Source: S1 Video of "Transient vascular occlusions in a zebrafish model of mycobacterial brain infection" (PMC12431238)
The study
The authors inject Mycobacterium marinum, a fish relative of the tuberculosis bacterium, into the bloodstream of transparent zebrafish larvae at 3 days post fertilization, and use live confocal imaging to study the brain's blood vessels during early infection.

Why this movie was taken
It is the uninfected control for fast imaging of red blood cells. The larva was injected with PBS, without bacteria, and embedded in agarose. Single panel: one brain blood vessel, with endothelial cells in green (flk1:GFP) and red blood cells in red (gata1a:DsRed). Companion movies show vessels in infected larvae. Resonant scanning confocal, stated as 83.3 frames per second for about 10 s; the printed clock runs from 0 to 10.292 s. Many frames in the file seem to be duplicates. The printed scale bar appears to read 30 µm, but the paper gives zebrafish red blood cells as about 7–8 µm, so treat the scale with caution. The larva's exact age is not stated for this movie.

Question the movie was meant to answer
How do red blood cells behave in a brain vessel of a larva without infection, and do their positions change over time?

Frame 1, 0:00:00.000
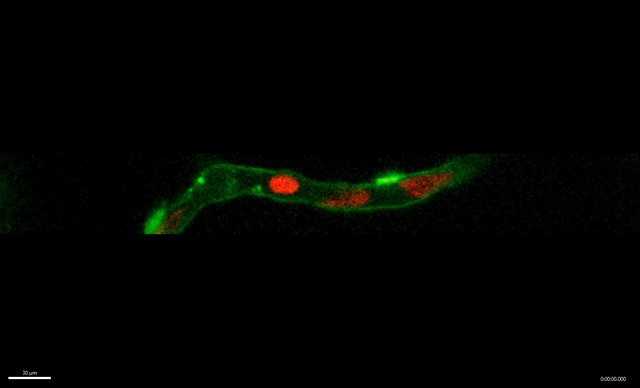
This is a brain capillary in a living zebrafish larva: a tube of thin endothelial cells, marked by flk1:GFP, carrying gata1a:DsRed red blood cells. The heart's pressure drives plasma and cells through it, delivering oxygen and exerting shear on the wall. Fish red cells keep their nuclei and are flattened ellipsoids, so in a vessel this narrow they must travel nearly in single file and may deform. In larvae, capillary flow commonly speeds up and slows with each heartbeat. This larva received only PBS, so the movie tests how cells move, or whether they change position, without infection.

The vessel is open and occupied: its walls run as two continuous lines around a dark lumen, and four red cells are spaced along it. One compact oval cell has strong DsRed, while the others look fainter and more elongated, perhaps from lower reporter expression, lying out of focus, or moving during the scan. The bright thickenings on the wall are probably endothelial cell bodies around their nuclei; the small bright spots near the bend are unidentified. The oval cell nearly fills the lumen. By the printed bar it would be about 20 µm long, too large for a red cell, so the bar is doubtful. One frame cannot show flow or its direction.

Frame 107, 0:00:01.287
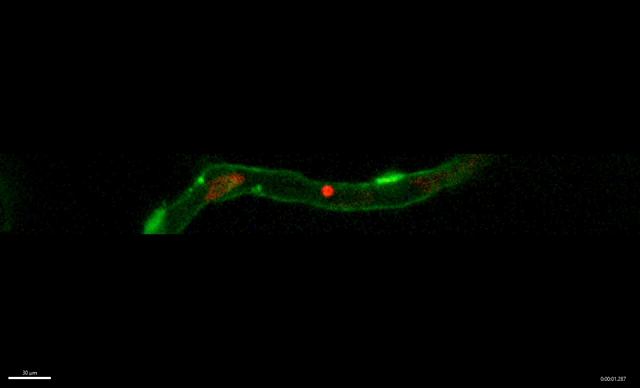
Blood is flowing through this capillary in one direction and in pulses, so no red cell keeps its place. Cells come up the narrow limb, round the bend and leave past the wall thickening: the compact oval cell seen at the start, just past the bend, is leaving the far end by 0.146 s, roughly 170 µm/s if a typical cell is 7–8 µm long. Cells all along the segment quicken and slow together about every 0.22 s, without stopping or reversing, as expected if heartbeats drive them. Occupancy swings from several separate cells to a close pair beside the bend and then open plasma, because cells enter irregularly. The wall and its bright spots stay put, so the cells are moving, not the tissue.

Blunt ends lead and tapered ends trail, probably because flow and the narrow lumen shape the cells. A small DsRed sphere enters the limb just after 1.1 s and rides along with the stream. It is about a fifth of a red cell's length and keeps the same diameter as it travels, which favours a red-cell fragment or other small body over a whole cell cut near its edge by the optical plane.

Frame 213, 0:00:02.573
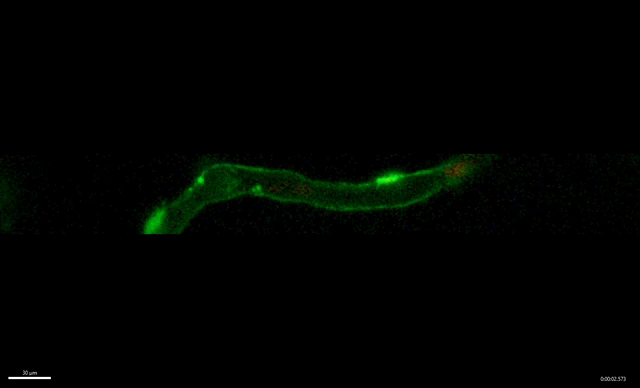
Red cells keep pulsing through without lodging: about 1.3 s later, the lumen holds only two faint traces of DsRed, and the small sphere has ridden out past the wall thickening by about 1.5 s at an unchanged size, so it was not stuck to the wall. Speed rises and falls about every 0.22 s along the whole segment. The cells come in irregular groups. A close pair sits at the bend at 1.505 s, three cells crowd the bend region at 2.136 s while the rest of the segment is only plasma, and two large cells lie beyond it at 2.355 s. The vessel caliber does not change, so these swings reflect uneven cell entry rather than constriction.

A similar dim, tapered cell lies beneath the wall thickening at both 1.505 and 1.699 s, but they are different cells. The first leaves the far end, the bright front cell of the pair follows it, and the mottled rear cell of the pair then arrives in the same place and pose. Some cells are bright, blunt and almost span the lumen, while others are thin and dim; flattened cells turned differently to the optical plane, or lying partly outside it, could explain this as well as deformation.

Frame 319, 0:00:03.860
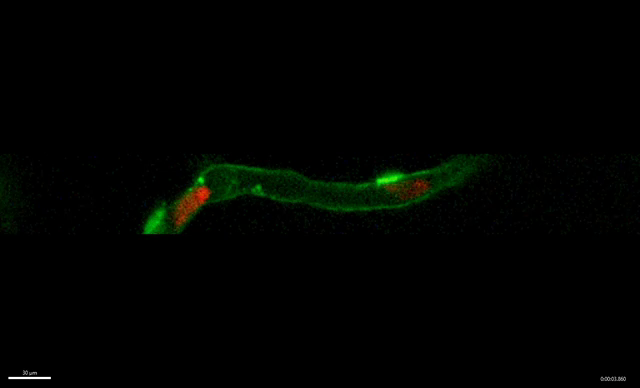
Red cells keep moving through an unobstructed capillary, and each position is repeatedly occupied and then cleared. The lumen is almost empty of DsRed at first. At 3.204 s two strongly labelled cells lie beyond the bend, separated by plasma. At 3.447 s a single bright cell fills the bend, domed against the outer wall and following the inner one; by 3.641 s only a faint, mottled cell is there. The domed cell probably bends its flexible membrane and cytoskeleton to fit the turn, and it does not lodge. The small flk1:GFP spot on the inner wall stays put as cells pass, so it is probably part of the endothelium and does not block flow.

The domed cell can be followed all the way: it is the elongated bright cell beneath the wall thickening at 3.641 s, having straightened on the way, and it leaves the segment by about 3.7 s. It averages roughly 140 µm/s, taking a typical cell as 7–8 µm long. Its narrower end points back toward the bend, so the taper is again the trailing end. The pulsing continues at the same pace, including when few cells are present, which fits a regular beat arriving from upstream rather than cells obstructing one another.

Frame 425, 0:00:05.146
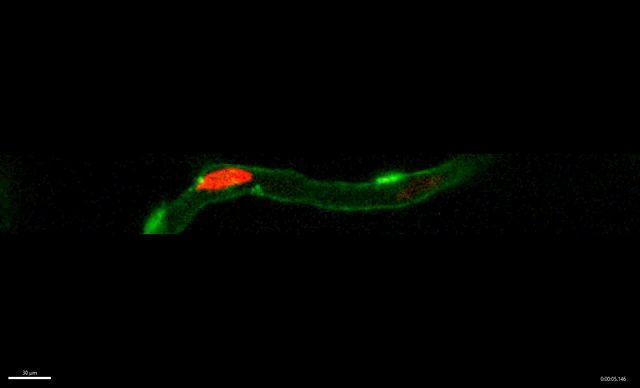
Red cells still pass through without lodging, and supply remains uneven. The narrow limb before the bend holds a cell at 3.860 s, is clear at 4.078 s, and is occupied again by 4.515 s. By 4.709 s at least four cells are spread along the segment, yet at 5.146 s only one strong DsRed cell and a faint trace remain. The steady wall again favours irregular entry over constriction.

In the narrow limb, a cell nearly spans the lumen. In the wider bend, the bright cell at 5.146 s lies against the outer wall, leaving plasma along the inner one, so cells there have some lateral freedom. One cell overlaps the inner-wall spot at 4.272 s without stopping.

Dim, mottled DsRed sits at the bend from 4.515 to 4.928 s, but it belongs to successive cells: the first has moved on by about 4.54 s, a bright cell follows it through the bend, and further mottled cells come behind. All of them creep together in the slow phase near 4.6 s and surge together near 4.7 s, so a pulse can crowd the bend briefly without any cell being held. The two cells farther along at 4.709 s leave the segment before 4.928 s, and those seen there then are their followers.

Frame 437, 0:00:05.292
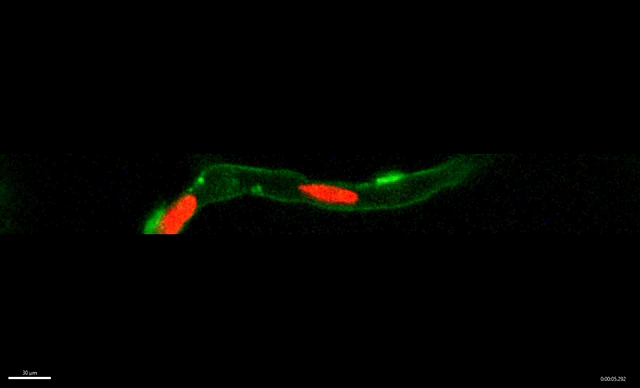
One red cell now shows a whole fast-to-slow phase of the pulse as it rounds the bend. This strongly DsRed-labelled cell leaves the bend and stops being fast just short of the wall thickening, while the faint cell ahead of it moves away and disappears and another enters the narrow limb behind. Its blunt end leads and its taper trails. It pivots to follow the vessel with little change in length, so turning matters more here than deformation.

The tracked cell covers nearly two of its own lengths in 0.146 s, roughly 100 µm/s if it is 7–8 µm long. It is fastest between about 5.17 and 5.22 s, then slows to roughly half that rate without stopping. The slow point near 5.26 s comes about a quarter of a second after the previous one near 5.01 s, in step with the rhythm present since the start, so a fading heartbeat pulse is the best explanation; vessel geometry may shape the details. The wall holds still, and the cell passes the inner-wall spot without catching.

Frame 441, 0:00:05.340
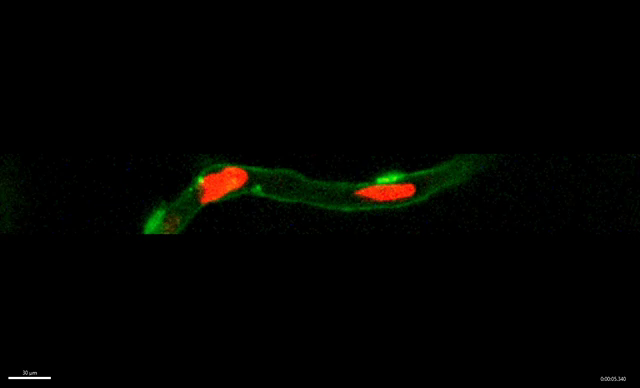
Flow through the capillary is speeding up with the next pulse, and the speed-up is shared. The tracked red cell advances about one of its own lengths in 0.048 s, roughly 150 µm/s if it is 7–8 µm long, and the cell behind it accelerates from the narrow limb into the bend. Both move farther in the second half of the interval, with little change in the plasma gap between them. This points to a change in driving pressure and weakens local geometry as the main cause. The rise follows the preceding surge, near 5.11 s, by about 0.23 s, the same spacing as earlier surges. That is about 260 beats per minute: faster than the roughly 200 reported for zebrafish embryos at 28 °C, but below the 325 reported at 35 °C [PMC7005164], so a brisk heartbeat is a plausible source.

The following cell shortens and broadens as it enters the wider bend, probably recoiling from confinement, although rotation could contribute. The tracked cell keeps its length and slides beneath the wall thickening unhindered, while faint DsRed in the narrow limb suggests another cell arriving.

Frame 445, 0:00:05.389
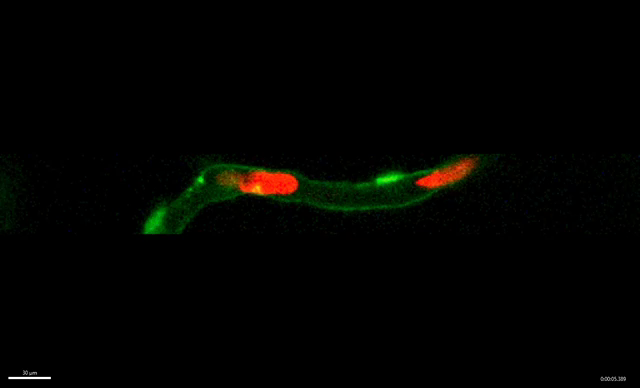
The red cells keep up the fast flow reached in the last interval without clear further acceleration: the leading cell again covers about one of its own lengths in 0.049 s, roughly 150 µm/s, with similar steps in both halves. The cell behind it moves more slowly, so the plasma gap between them widens slightly. The faint third cell crosses the narrow limb almost twice as fast as it then moves in the bend, and ends up against the second cell. The same volume flow through a wider lumen must slow, so local geometry matters more than I allowed last time, on top of the shared rise. This catching-up could also explain the close pairs seen at the bend earlier.

The second cell straightens as it slides past the inner-wall spot without catching. The third stays dim while travelling with the stream, which favours low DsRed or an off-plane path over blur. The leader dims where the vessel wall also fades, probably leaving the focal plane.

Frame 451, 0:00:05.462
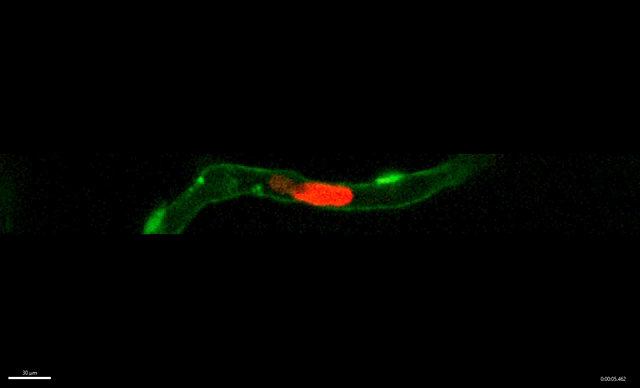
The second and third red cells now travel together as a close pair. The brightly DsRed-labelled second cell advances almost one cell length in 0.073 s, roughly 100 µm/s if it is 7–8 µm long, with the dim third cell keeping pace behind it. The vessel is too narrow for easy overtaking, so catching up at the bend probably produced this short train, and shared flow then carries it on.

The surge that began near 5.3 s has passed and both cells are slower than their predecessor was at its fastest. They still speed up by about a quarter or more in the final 0.025 s as they leave the wider bend. Narrowing of the vessel is the likelier cause here, because in the regular pulse this is a time of falling flow, though a brief shared rise cannot be excluded. The second cell keeps its length and blunt front, so it is mainly turning to follow the wall.

The leader exits along the upward-curving vessel, probably leaving the imaged slice. No new cell enters the narrow limb, leaving plasma at both ends of the segment. The flk1:GFP spot reappears unmoved once the pair has passed, further evidence that it neither catches cells nor travels with blood.

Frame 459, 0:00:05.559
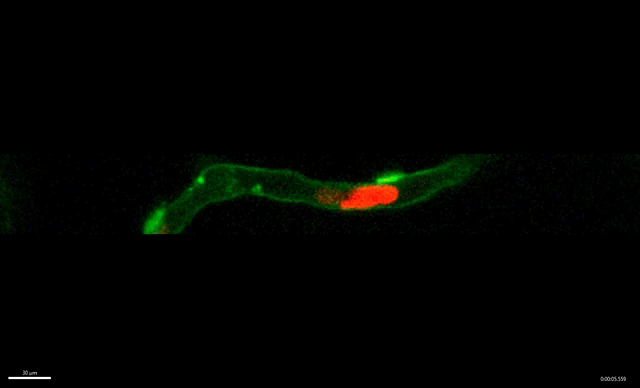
The blood slows and then picks up again, and the red-cell pair stays together through both phases. The brightly DsRed-labelled cell advances about four-fifths of its length in 0.097 s, averaging roughly 60 µm/s if it is 7–8 µm long. Its speed falls to little more than half its starting value around 5.50 s, then nearly doubles by the end. The dim follower changes pace with it while leaving the bend, so a change in flow explains this better than local vessel shape. This slow point follows the previous one, near 5.26 s, by about a quarter of a second, keeping to the rhythm of the whole recording so far, so it is best read as the slow phase between two heartbeats.

The bright cell keeps its length and tilts along the curving wall, passing beneath the endothelial thickening without catching. Its oblique, tapered rear still trails, with the follower close behind. Faint DsRed appears at the start of the narrow limb, probably the next red cell arriving after a plasma-only gap.

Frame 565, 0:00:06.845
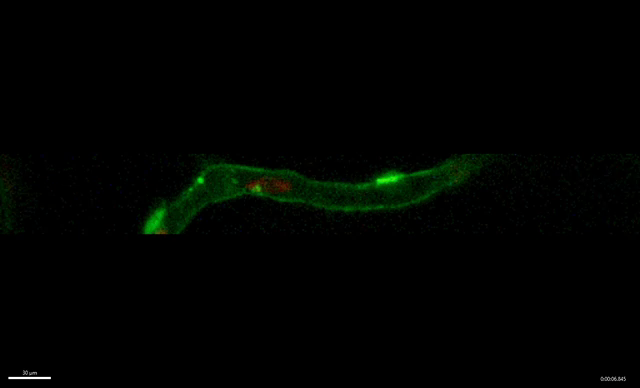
One red cell is held up at the bend for more than a third of a second while others stream past it. A strongly labelled cell comes up the narrow limb at 5.777 s, runs into the outer corner of the bend and stays there from about 5.80 to 6.17 s, roughly one and a half pulses. Meanwhile at least two dimmer cells squeeze by along the inner wall, at about 5.9 and 6.05 s, so the vessel is never blocked. The held cell dims, and its DsRed reaches slightly beyond the outer wall line, where faint flk1:GFP also lies. It has probably slipped partly out of the optical plane into a recess or the mouth of a side branch; sticking to the wall is a less likely alternative. It brightens, creeps along the outer wall, and is swept off as the next surge rises near 6.25 s. It is almost certainly the blunt cell at the bend at 6.214 s and the one beneath the wall thickening at 6.408 s.

Elsewhere cells pass singly or in loose pairs, with the pulse still recurring about every 0.23 s and the caliber unchanged. The released cell shows a dimmer centre at 6.408 s, probably its nucleus holding less DsRed, although a tilted or dished shape could look similar. The cell at 6.627 s is longer, with its taper trailing, and overlaps the inner-wall spot; it clears the segment before 6.845 s, when a dim successor is there.

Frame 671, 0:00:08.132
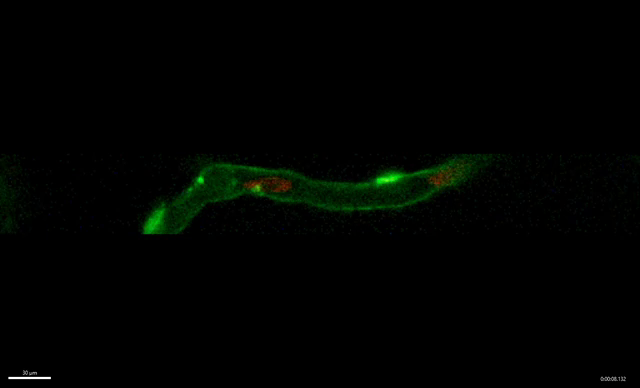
Red cells keep arriving irregularly without lodging, so positions are repeatedly exchanged rather than held. A dim cell overlaps the inner-wall spot at both 6.845 and 8.132 s in nearly the same pose, which could suggest a trapped cell, but the first is carried on with the stream and that site is clear at 7.064 s, so it was vacated and later refilled. The segment is almost free of DsRed near 7.2 s and holds three cells at 7.719 s, while the vessel caliber stays unchanged, again favouring uneven entry.

The bright cell beneath the wall thickening at 7.064 s has a blunt front, trailing taper and dimmer centre. A dimmer centre recurs in a cell there at 7.719 s. This modestly strengthens the nucleus explanation, since bulky DsRed tetramers probably enter nuclei poorly, but a dished shape still fits.

Between 7.719 and 7.913 s cells move on by roughly three to four lengths, so similar views at those times show one cell taking over another's position. The shared pulse continues at about 0.23 s, and cells slow in each trough without stopping.

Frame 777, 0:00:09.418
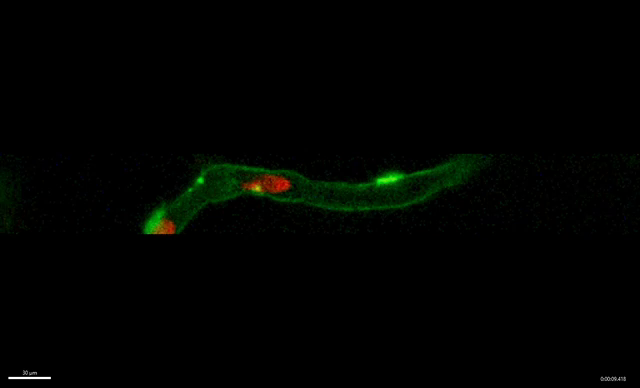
Red cells continue to replace one another along the capillary, one of them nearly stalls in a deep slow phase, and a long, cell-poor stretch then passes. The tapered, strongly DsRed-labelled cell in the bend at 8.350 s is the one beneath the wall thickening at 8.544 s, averaging roughly 150 µm/s, taking a typical cell as 7–8 µm. Cells at both sites at 8.544 and 8.787 s are successive ones. The second of them, which nearly spans the lumen just before the thickening, creeps only about a fifth of its length between roughly 8.64 and 8.74 s. The cell behind it slows too as it enters the bend, but gains on it. Both surge on with the next pulse near 8.8 s, so this is a very brief near-stop in low flow, perhaps deepened by friction with the wall, not lodging.

By 8.981 s the bend has cleared and a single cell is leaving beyond the thickening. The whole segment is almost free of DsRed at 9.200 s, yet a very dim cell crosses it between about 9.0 and 9.25 s at ordinary speed, so plasma is still flowing. By 9.418 s one bright cell overlaps the inner-wall spot and another enters the narrow limb. The caliber never visibly changes, so the gap probably reflects how red cells were distributed upstream.

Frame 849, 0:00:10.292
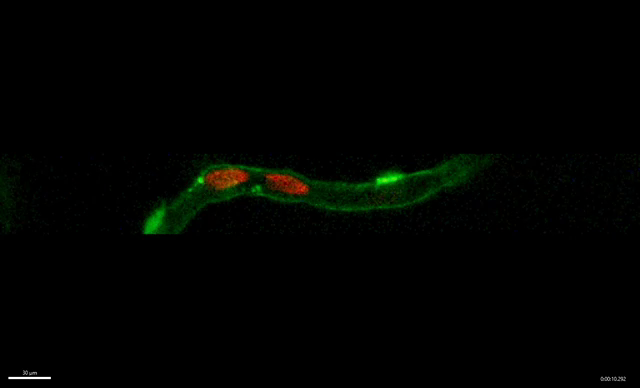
Perfusion continues to the end of the recording, with red cells passing in short groups on a steady pulse. A surge near 9.5 s carries the bright cell at the inner-wall spot out past the wall thickening within about 0.1 s, roughly 250 µm/s if a typical cell is 7–8 µm long; the bright cell midway along at 9.564 s is its follower from the narrow limb. As that follower arrives, a dim cell appears at the outer corner of the bend without having crossed the narrow limb. It lingers there for about 0.2 s, grows longer and joins the stream by about 9.7 s. A cell was held at the same corner near 6 s, so an opening out of the imaged plane there, perhaps a joining branch, is now more likely.

A train of three, a strongly labelled leader, a dim middle cell and another behind at 9.855 s, appears in the same order farther along at 10.001 s. Each has advanced about two and a half cell lengths, roughly 130 µm/s, so common flow carries the group.

At 10.146 s the bend is almost clear, yet by 10.292 s two new cells occupy it. Over the 10 s, this uninfected capillary keeps a steady caliber and exchanges its red cells under a pulse recurring about every 0.23 s. Its only clear hold-up of a cell was temporary, and the flk1:GFP spot stays fixed without catching any.

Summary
Pressure from the heart drives plasma and red cells through this brain capillary, a tube of flk1:GFP-labelled endothelium barely wider than one red cell. gata1a:DsRed cells travel one way throughout, from the narrow limb, around the bend and past the wall thickening, blunt end first and taper trailing. The segment fills and clears repeatedly, often within tenths of a second, while its caliber stays unchanged to within about 1%, so uneven cell entry is the likeliest cause.

Flow is strongly pulsatile. Cells at all points along the vessel quicken and slow together about every 0.23 s for the whole 10 s, between roughly 90 and 200 µm/s in typical slow and fast phases, if a cell is 7–8 µm long. A bar of the same length in a companion movie reads 7 µm, which would make these cells about 8 µm, so the printed 30 µm is probably wrong. The cells mainly pivot to follow the wall. One cell is held at the outer corner of the bend from about 5.80 to 6.17 s while others pass, then rejoins the stream. Another nearly stalls near 8.7 s, a cell-poor stretch passes around 9.2 s, and two new cells occupy the bend at 10.292 s.

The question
In this vessel the answer is clear: red cells keep flowing in one direction with each pulse, and their positions change throughout. Sites refilled by similar-looking cells were vacated in between: the inner-wall spot is covered at 6.845 and 8.132 s but clear at 7.064 s. No cell lodged for good and flow was never blocked. Brief hold-ups do occur without infection, however: about 0.37 s at the bend, about 0.1 s of near-standstill before the thickening, and about 0.2 s for a dim cell at the same corner of the bend from 9.44 s. Short pauses alone are therefore not a sign of infection.

The movie only partly answers how uninfected brain vessels behave in general, because it shows one vessel in one larva for 10 s, and it cannot by itself show what infection changes.

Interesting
First, the pulse is so regular that it is very probably the heartbeat, at about 260 beats per minute by the printed clock. That is brisk: zebrafish embryos are reported at about 200 at 28 °C and 325 at 35 °C [PMC7005164]. A warm or unanaesthetized larva could explain it. Recording the heart and temperature simultaneously, with verified frame times, would test it.

Second, the outer corner of the bend may be the mouth of a side branch. The held cell's DsRed reached beyond the wall line there, and near 9.44 s a dim cell appeared there without crossing the narrow limb. Confidence is moderate; a blind recess or a cell slipping out of focus remains possible. A volume scan of the same bend would settle it and show whether junctions are where red cells normally pause.

Third, trains of red cells may form at the bend. A dim cell crossed the narrow limb quickly, slowed and caught the cell ahead by 5.389 s, and the pair then travelled together. I am fairly sure of this one event. Tracking many cells through bends and straight segments, at known phases of the pulse, would show whether wider bends routinely create clusters and plasma gaps.

Fourth, DsRed differs strongly between cells, and some have dimmer centres (6.408, 7.064 and 7.719 s). The dim centre is probably the nucleus, with moderate confidence. Brightness could reflect cell age or expression, but focal depth also matters. A nuclear marker and volumetric imaging of slowed or collected blood would separate these explanations.

